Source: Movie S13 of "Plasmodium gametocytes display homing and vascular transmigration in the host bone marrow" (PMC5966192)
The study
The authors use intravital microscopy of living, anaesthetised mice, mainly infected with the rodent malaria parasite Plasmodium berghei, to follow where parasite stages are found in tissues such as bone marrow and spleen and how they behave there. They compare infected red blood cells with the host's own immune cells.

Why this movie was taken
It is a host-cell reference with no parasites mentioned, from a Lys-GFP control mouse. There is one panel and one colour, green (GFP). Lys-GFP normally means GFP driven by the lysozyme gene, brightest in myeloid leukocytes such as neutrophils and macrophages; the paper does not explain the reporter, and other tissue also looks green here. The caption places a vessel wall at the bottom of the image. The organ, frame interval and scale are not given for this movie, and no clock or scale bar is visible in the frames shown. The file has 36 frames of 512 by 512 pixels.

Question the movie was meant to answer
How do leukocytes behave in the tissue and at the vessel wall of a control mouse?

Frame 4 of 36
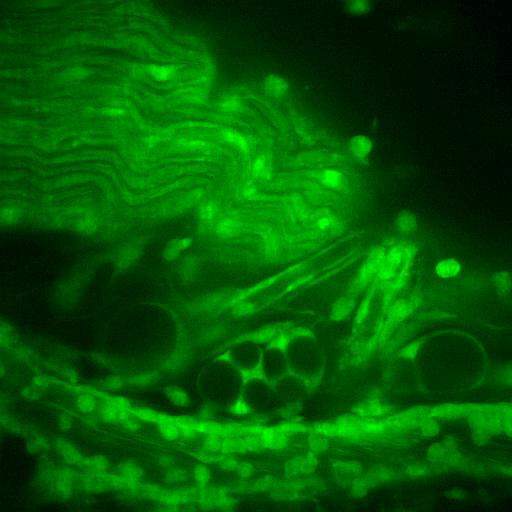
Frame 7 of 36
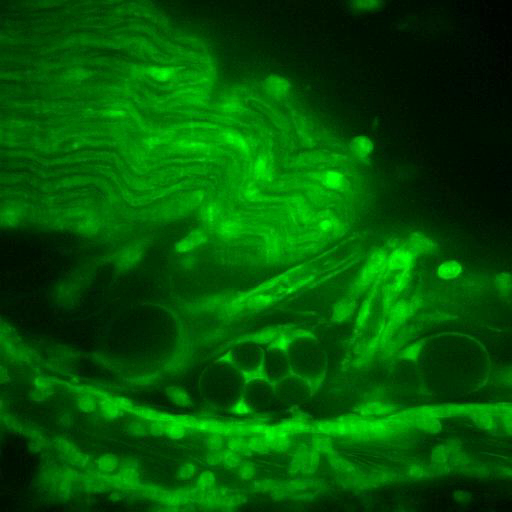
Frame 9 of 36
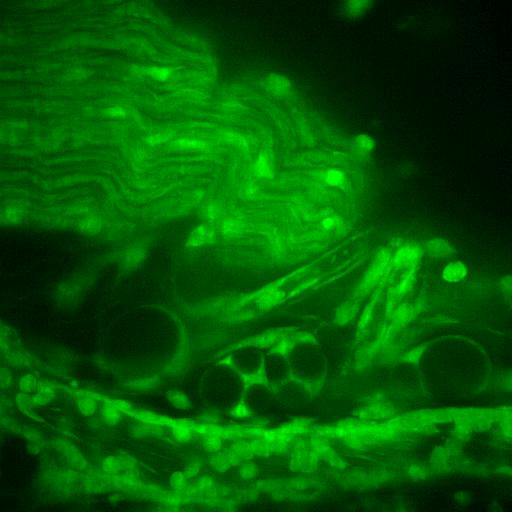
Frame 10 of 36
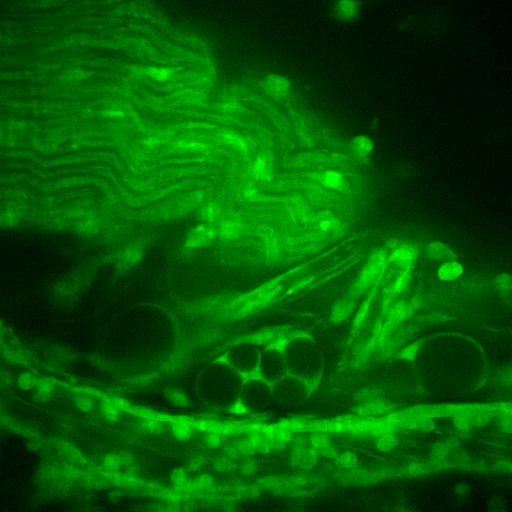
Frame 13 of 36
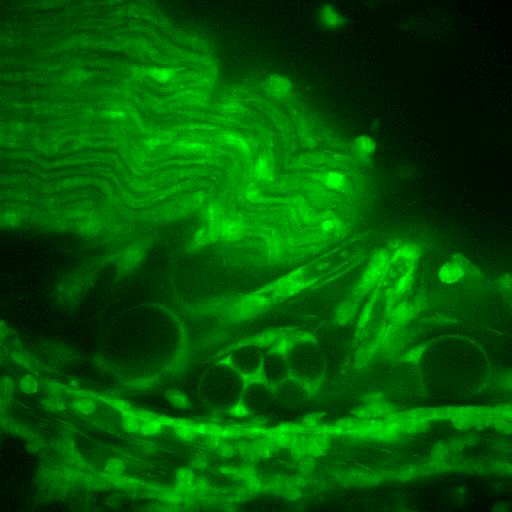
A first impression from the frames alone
Slow-moving GFP-bright train plugs a probable capillary, clears within one frame interval, then the plug rebuilds. Seen: a blunt-fronted mass enters the tube, creeps by fractions of a cell width per frame, packs into a column (frames 15-17) and splits into a leader and a follower (frames 18-24). By frame 25 the tube is almost empty between sharp walls. A new blunt block then forms at the same trailing end and stalls (frames 28-36). Established: stiff leukocytes can stall in capillaries. Inference: a leukocyte-driven block and release cycle may be running in a mouse with no stated infection, with one stiff cell setting the pace. The unusual features are the long creep, the abrupt release and the second plug at the same end, which suggest a fixed narrowing or branch there. A focus shift at frames 24-25 could exaggerate the clearing, but does not easily explain the many frames of directed advance or the second build-up.

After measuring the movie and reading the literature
White cells creep through, then abruptly leave, a microvessel
In one small vessel of one mouse described as a control, a short file of green cells, probably white blood cells, creeps along, vanishes between two frames, and is followed by a second group entering from the same side; whether they crawl or are pushed is not settled.

What could not be tested comes first. The movie has no flow dye, no cell or vessel marker, no stated interval and no z-stack, so the cause of the slow advance and of the release is open. Everything rests on one tube, one clearing and one partial second entry.

The motion itself is real. After registration and straightening, a kymograph shows bright cells entering at the left, advancing, pausing for about three frames, then a leader and follower moving in parallel, at 5.9 px/frame early and 7.4-8.2 later. At frame 24 three segments occupy the tube; at frame 25 only a trailing block remains. Frames 23 and 25, full and empty, match closely in three of three surrounding tissue patches (r=0.968-0.984), so a change of focus is a poor explanation. Local movement of the tube alone is not excluded. The exit is unseen, and the remaining block lies about 20 px behind the earlier third segment, so backward movement is possible.

Crawling or pushing? One of three leukocytes tracked outside the tube moves at about the train's speed (median step 6.8 px/frame); the other two are slower than the train (5.7 and 3.3), which counts against crawling. The leader changes shape and fills less than 90% of the lumen in six of seven frames, which favours crawling; the packed zones fill it completely and the cells keep a constant gap, which favours a pushed column. I put crawling and crowding at about 50% and a passive plug at about 30%. The disappearance needs roughly 80 px of travel in one interval, so crawling alone cannot explain it.

A fixed narrowing is not supported: the trailing end is where the tube leaves the image plane, and the two groups paused in different places. A repeating cycle is not shown. A tissue jerk at frame 24 coincides with the release, but similar jerks elsewhere had none. Many leukocytes line the large vessel below, so 'control' may not mean resting tissue (inference).

The source paper cites the movie for leukocyte motility, and its caption mentions crawling adhesion at the image centre; Fig. 5 and fig. S2 do not show this vessel. Three other movies cannot test it. The nearest opened paper, PMC4192594, already describes several neutrophils crawling in one capillary with lost perfusion; PMC10495839 describes repeated stalls in healthy brain. What remains new is one time course. This is a clear single example of a known behaviour.

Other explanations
1. Passive plug creeping under pressure, one stiff leukocyte setting the pace (first reader), about 30%. For: full-width packing, parallel motion, constant gap, sudden exit. Against: partial filling by the leader, speed within reach of crawling. Not excluded.
2. Lymphatic with crawling neutrophils, about 10%. For: published (PMC5347029). Against: straight narrow double-walled tube, sudden exit. No marker.
3. Focus or position change faking the clearing, about 5%. Against: 3 of 3 tissue patches match between frames 23 and 25, walls sharp in frame 25. Local z-motion of the tube alone is untested.
4. Other, for example flow reversal drawing cells back, about 5%: the rear block's backward offset allows it; direction of exit is unseen.
Separate claims: a fixed narrowing or pericyte is not supported, since the trailing end is where the tube leaves the image plane, the 2 groups paused at 2 different places (s about 100 and 60-65), and wall spacing is similar at s=50-110. A cycle is not shown: 1 release, 1 partial refill.

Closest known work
Nearest: PMC4192594 (opened, passages). GR1+ neutrophils crawl inside skin capillaries near S. aureus beads, several in one capillary not unusual, 35-40% of capillaries occluded, integrin-dependent; sterile beads fewer than one neutrophil per 10 capillaries. Same: several leukocytes in one small vessel, slow. Left as new: only the time course of 1 train, its loss in one interval and a second entry, in a mouse with no stated infection.
PMC10495839 (opened, passages): brain capillary stalls in healthy mice, most under 8 s, a subset of capillaries stalling repeatedly, neutrophils suggested for long ones. Differs: brain, red-cell shadows.
PMC5347029 (opened, passages): LysM-GFP neutrophils crawl at 4-6 um/min in inflamed cremaster lymphatics. Differs: lymphatic, no plug described in the passages read.
PMC11710454, PMC8962364, PMC11537984, PMC8395146: titles/abstract openings only; immune-cell stalling or plugging in brain disease models.

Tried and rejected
Drift as the cause of the advance. Focus shift as the cause of the clearing. Duplicate or spliced frames (adjacent absolute differences 4-9.5, none zero). Simultaneous emptying of the neighbouring bright fan: none obvious by eye. Specks ahead of the column as a flow test: seen with it (frames 9, 13, 17) and after it (27, 29), too weak to decide. Swelling of the tube by the column: confounded, frame 16 is the poorest match in the fat patches. Flow streaks in the large vessel: present in many frames before and after, no clear link by eye.

